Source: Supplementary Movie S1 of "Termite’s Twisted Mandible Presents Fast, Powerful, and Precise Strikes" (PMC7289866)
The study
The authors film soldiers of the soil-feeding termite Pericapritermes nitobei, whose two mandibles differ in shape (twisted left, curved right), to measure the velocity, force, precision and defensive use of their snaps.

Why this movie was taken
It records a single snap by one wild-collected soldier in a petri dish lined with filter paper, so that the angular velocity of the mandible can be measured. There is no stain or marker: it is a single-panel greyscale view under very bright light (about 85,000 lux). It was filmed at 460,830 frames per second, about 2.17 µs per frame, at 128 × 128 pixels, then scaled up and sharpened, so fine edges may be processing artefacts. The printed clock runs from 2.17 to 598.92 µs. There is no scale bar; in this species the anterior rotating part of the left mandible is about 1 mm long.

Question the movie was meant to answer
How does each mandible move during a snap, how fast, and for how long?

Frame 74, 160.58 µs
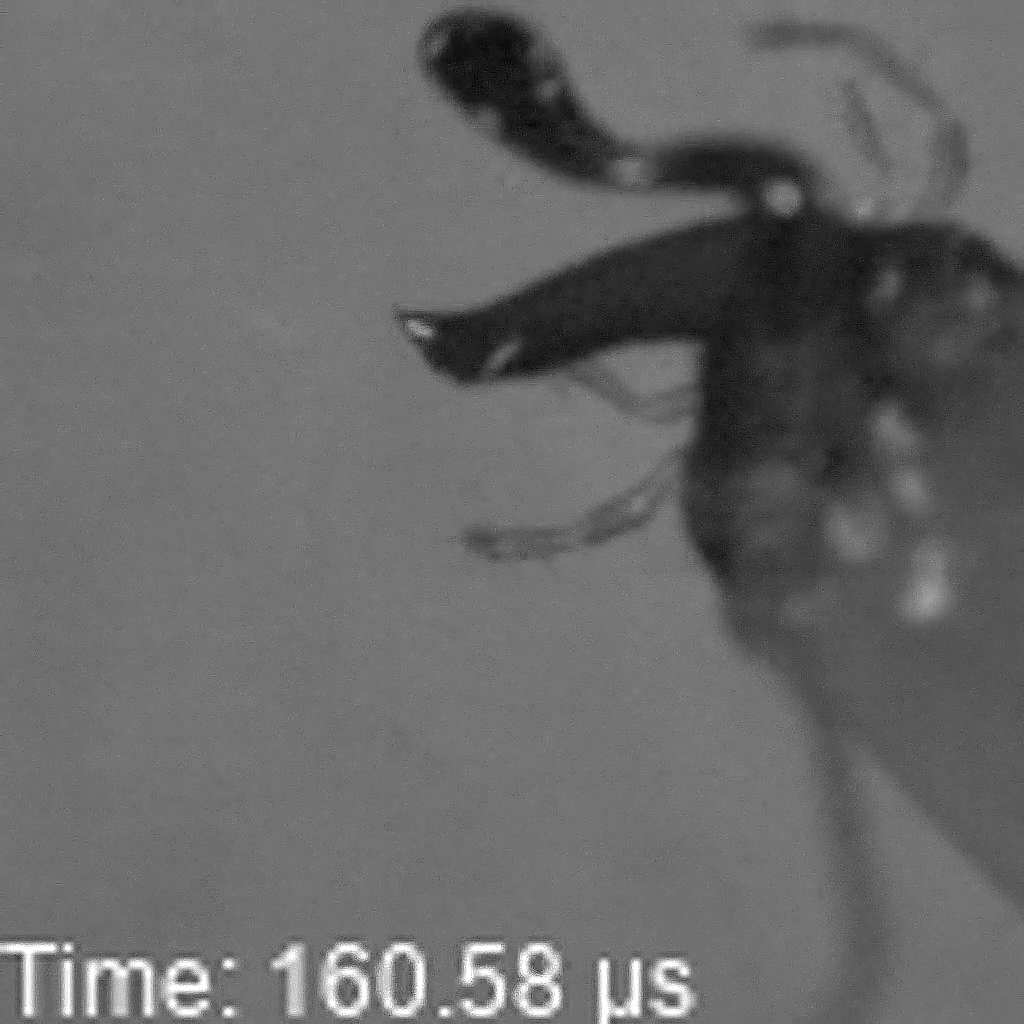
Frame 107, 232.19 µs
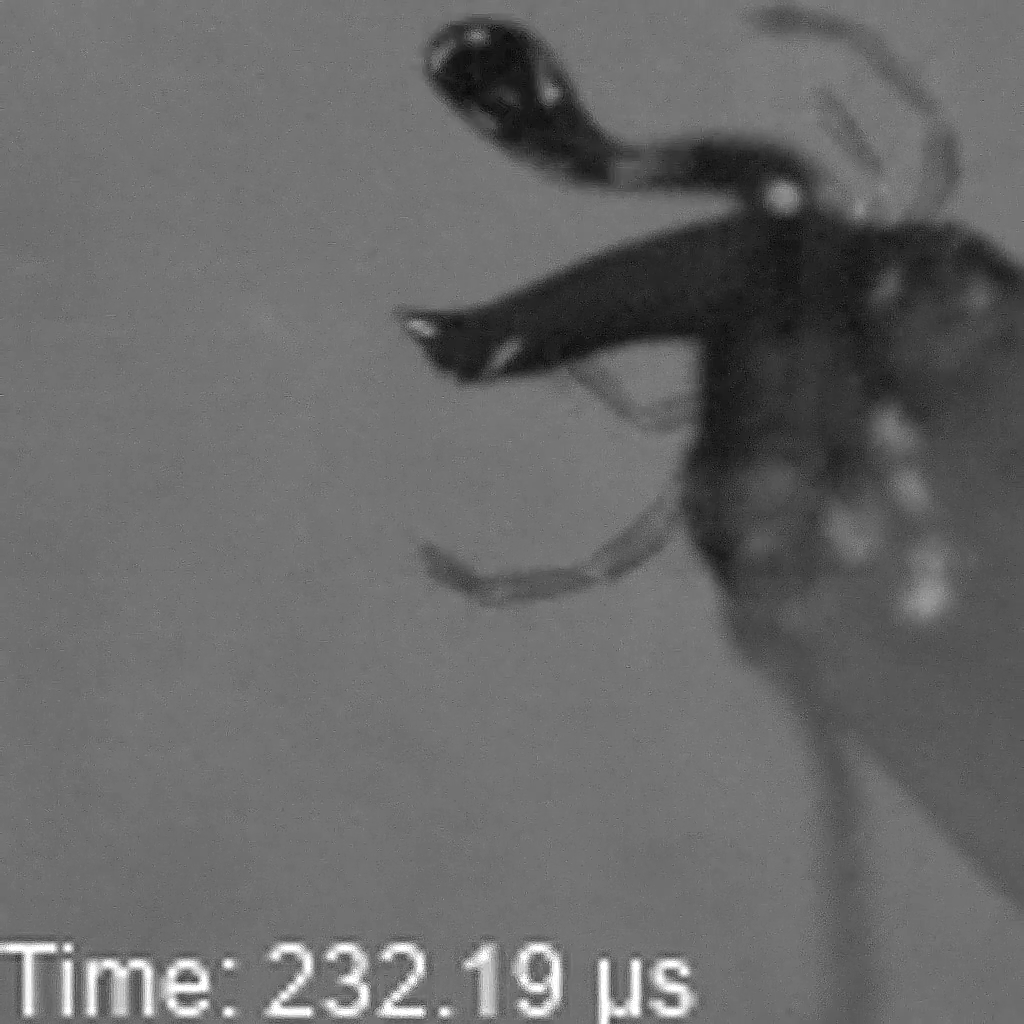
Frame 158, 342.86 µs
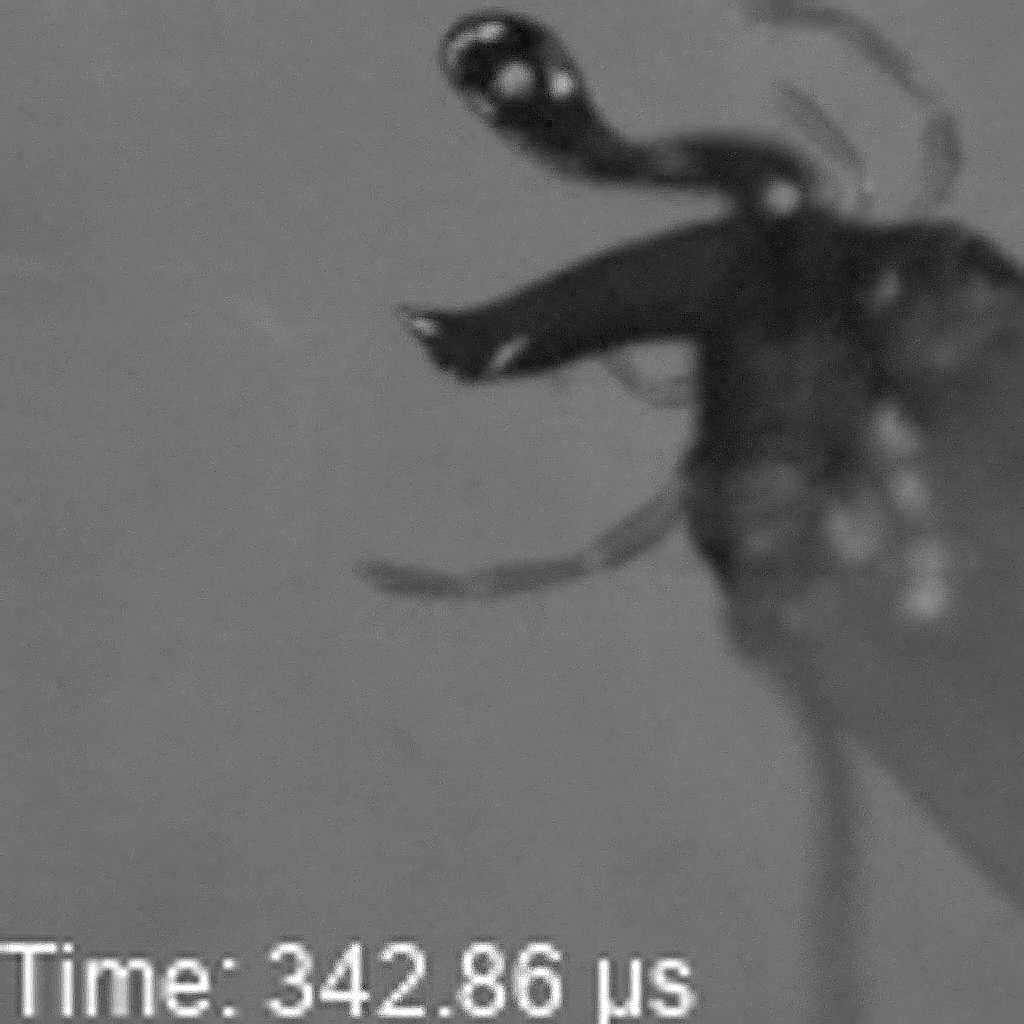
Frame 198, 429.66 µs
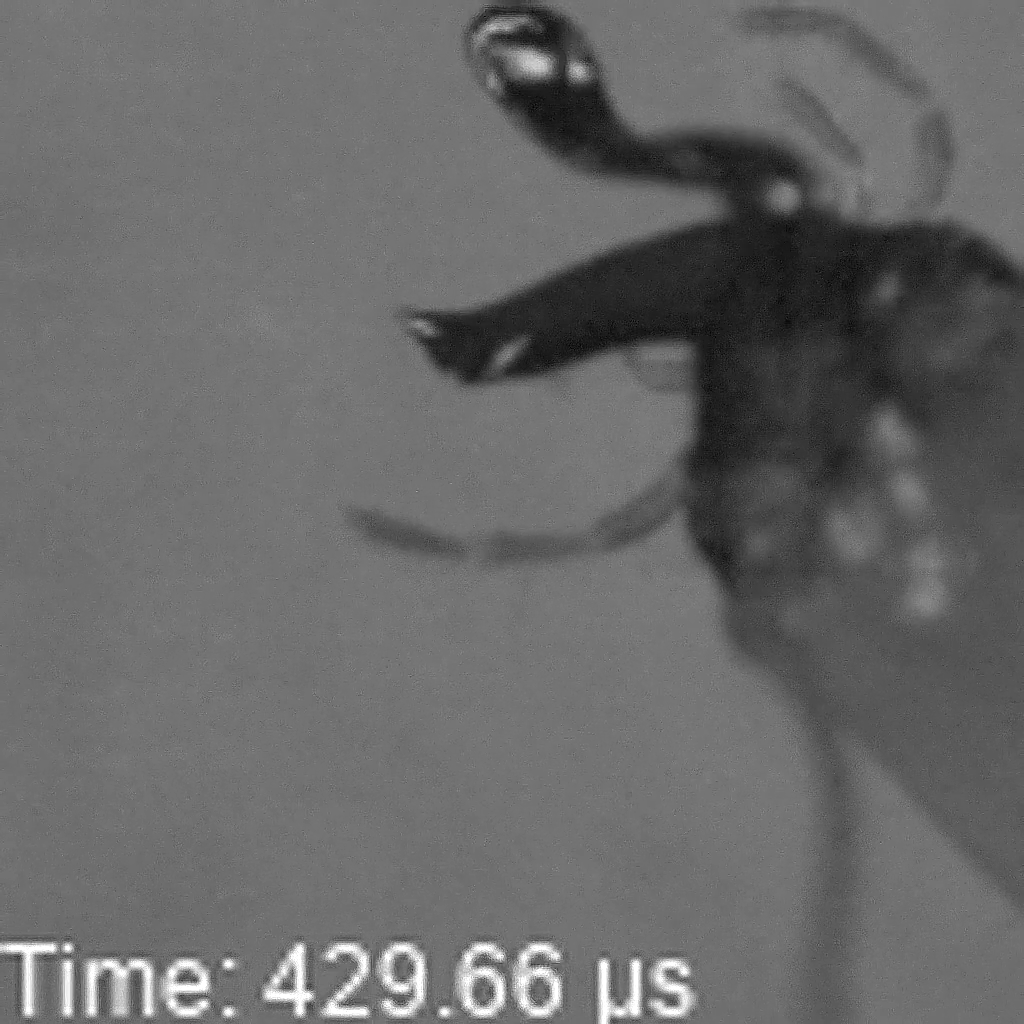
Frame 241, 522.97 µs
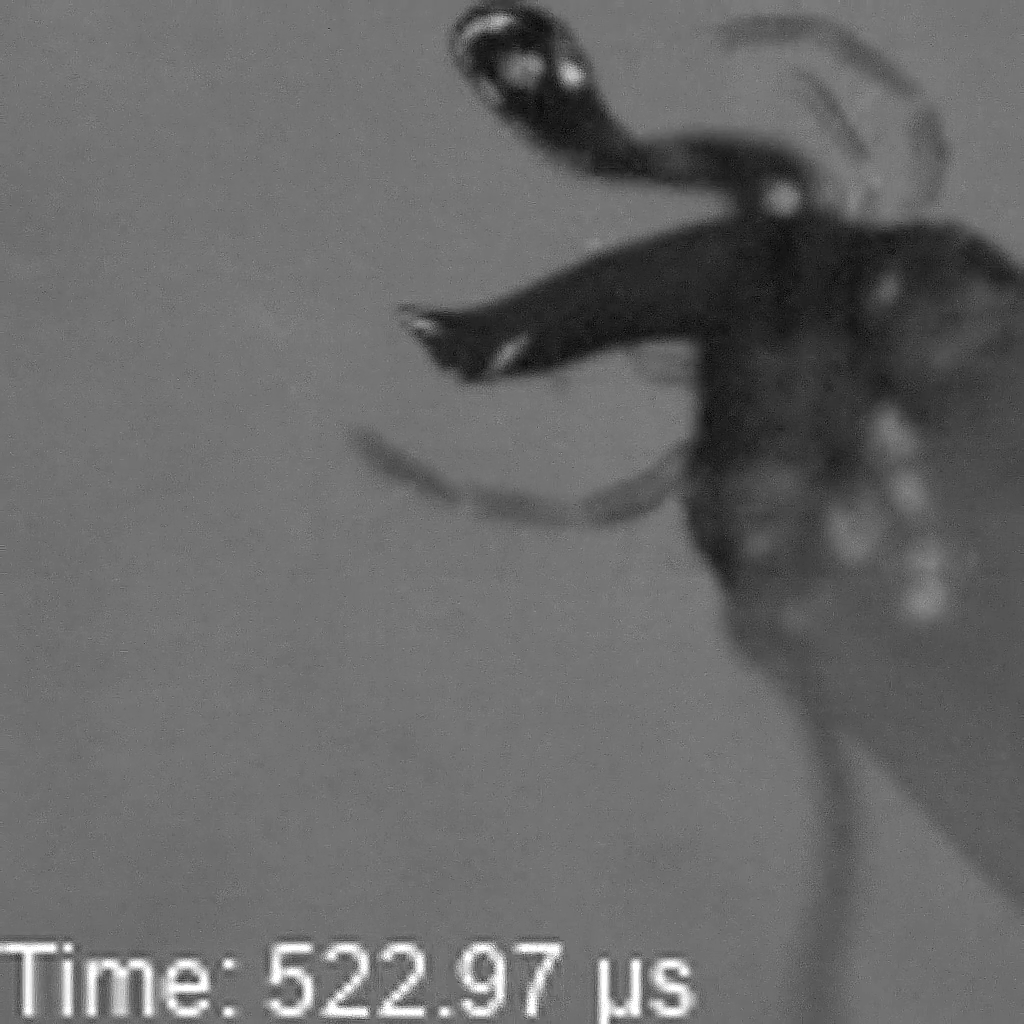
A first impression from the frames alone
The two ringing frequencies look like coupled bend-twist modes trading motion, not separate bending and twisting. The notes assign one frequency to bending and the other to twisting. The kymograph suggests something more specific. Inward limits about 19 frames apart lie within each burst, but across each lull (near frames 47, 122 and 196) the rhythm slips by about half a cycle. The spacings are roughly 47 frames (23 to 70), 27 (109 to 136) and 46 (174 to 220), close to 2.5, 1.5 and 2.5 cycles. A half-cycle slip with near-complete lulls means both vibrations contribute almost equally to shaft angle. Pure twist should barely swing the shaft, so equal contributions point to two hybrid modes, each part bend and part twist (or part out-of-plane bend). Motion would then pass back and forth as in a Wilberforce pendulum. The rounded end does keep rolling while the shaft is quiet, with a strong highlight change near frame 196. The timing is seen; the coupling is inference.

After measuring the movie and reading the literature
Snapped termite jaw alternates between swinging and foreshortening
In two of two soldiers filmed, the left jaw keeps ringing after its snap in two vibrations of similar size, so that its sideways swing fades while its apparent length pulses, and then the reverse; whether this is real bend-twist coupling or bending in two planes cannot be told from one camera.

What cannot be tested here comes first: one camera cannot separate twist from bending toward the lens, and no movie tests elastic coupling.

After its snap, the left mandible of a Pericapritermes soldier rings. The first reader saw the swing fade and return with a half-cycle slip. That is correct: lulls fall at frames 46, 122 and 196, and two damped vibrations near 21.5 and 27.6 kHz leave 5-10% of edge motion unexplained, against 36-44% for one. 'Almost equally' is approximate; the ratio falls from about 1.05 to 0.6-0.8 late in the movie and differs along the mandible.

Does motion pass back and forth? I first judged not, because the width of the shaft base, the most roll-like measure, follows the lower vibration alone. A missing test changed this. Apparent blade length carries both vibrations, with one in step with the swing and the other opposed. The difference of the two explains 91% of length in the first soldier; their sum explains 26%. Leaving out whole stretches of frames still predicts it (R2 0.84). In the second soldier, whose tip stays in view, the length envelope is high when the swing is low (correlation -0.55 to -0.88). So 2 of 2 soldiers alternate between swinging and foreshortening. The blade can be seen to shorten and lengthen at the first lull.

This supports two oblique modes, including the first reader's bracketed option of out-of-plane bending. It does not establish bend and twist. Base width rises somewhat with swing (0.46 and 0.65), where exchange predicts a negative correlation. Two plain bends at 45 degrees to the camera would give the swing-length pattern with no coupling at all. Base width and highlights at about 22 kHz leave real roll in the lower mode possible.

The second soldier rings at about half the frequency (10.9 and 14.1 kHz), with nearly the same ratio. The cause is unknown. In both, the head and right mandible move at the same two frequencies while printed text or a dark object stays still, so the ringing is not confined to the left mandible.

The paper treats the snap as one rotation, plots at most 43.4 us and does not mention ringing. No nearer report was found among snapping jaws. Close modes in an asymmetric elastic beam are textbook mechanics, so this is a new case of a known kind. Two-camera filming would decide between twist and a second bend.

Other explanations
1. Two ordinary bends in nearly perpendicular planes, at about 45 degrees to the camera (0.5, as likely as anything richer). For: the S1 coefficients of length on the two modes are equal and opposite (-0.56, 0.54), just what this predicts; it needs no coupling. Against: the 40% pulse of basal width in one mode only; but tilt of a curved shaft could do this.
2. Bend-twist hybrid modes (0.3). For: low-mode width pulse in 2 of 2, highlight line near 22 kHz. Against: width does not alternate with swing.
3. One nearly pure in-plane bend and one nearly pure twist (0.05). Against: both modes swing the blade strongly in 2 of 2.
4. Nonlinear single mode or contact resetting phase (0.05). The fitted frequencies do drift up by 1-3% as amplitude falls (S2 10.94 to 11.16 and 14.05 to 14.37 kHz; S1 width 21.44 to 21.69), so mild nonlinearity exists; it does not make two lines.
5. Artefact (0.02). The S1 tip leaves the frame, so length is sampled mostly near inward limits and the lulls at 122 and 196 are unsampled; S2 does not have this gap after frame 60. Text is still.
6. Channel choice: two modes always allow some null channel. The width null holds in adjacent columns only; nearer the blade (x=150-158) both modes appear.

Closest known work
PMC7289866 (opened): nearest; same recordings, reports speed, duration and a bendable joint, treats motion as one rotation. Left as new: the post-snap ringing, its two modes and the swing/length alternation.
PMC6304126 (opened by word search only): Mystrium snap-jaw; the only hit for vibration, oscillation, rebound, torsion or finite-element terms was in its reference list.
Seen only as search openings, not opened: PMC8755791 (beam with coupled bending-torsion vibration), PMC11243907 (resonator with two orthogonal modes), PMC10577034 (leaf-cutter mandibles rotate about more than one axis). They share mode physics or multi-axis motion, not elastic ringing of a jaw. Ten searches found nothing closer. Click-beetle post-release oscillation is a lead from memory; not found.

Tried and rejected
My first version put exchange at 0.1 from width alone; direct fits of blade length overturned that. The earlier S2 angle/radius correlation of -0.25 used a wider filter band and another window; with a band suited to length and decay-corrected, bulb radius gives -0.55 (its band and the angle band differ). In S1 the upper-edge valley moves mainly in the low mode (11.1 and 3.1 px), so it does not show exchange. S1 blade width at row 26 rises and falls with swing (envelope correlation 0.63-0.74), against exchange, but that row cuts a tapering, tilted blade. Three-mode fits were unstable. S2 paper dot was a poor control. S2 bulb tracking before frame 60 was excluded. S1 columns x=158-164 lose contrast at the waist.

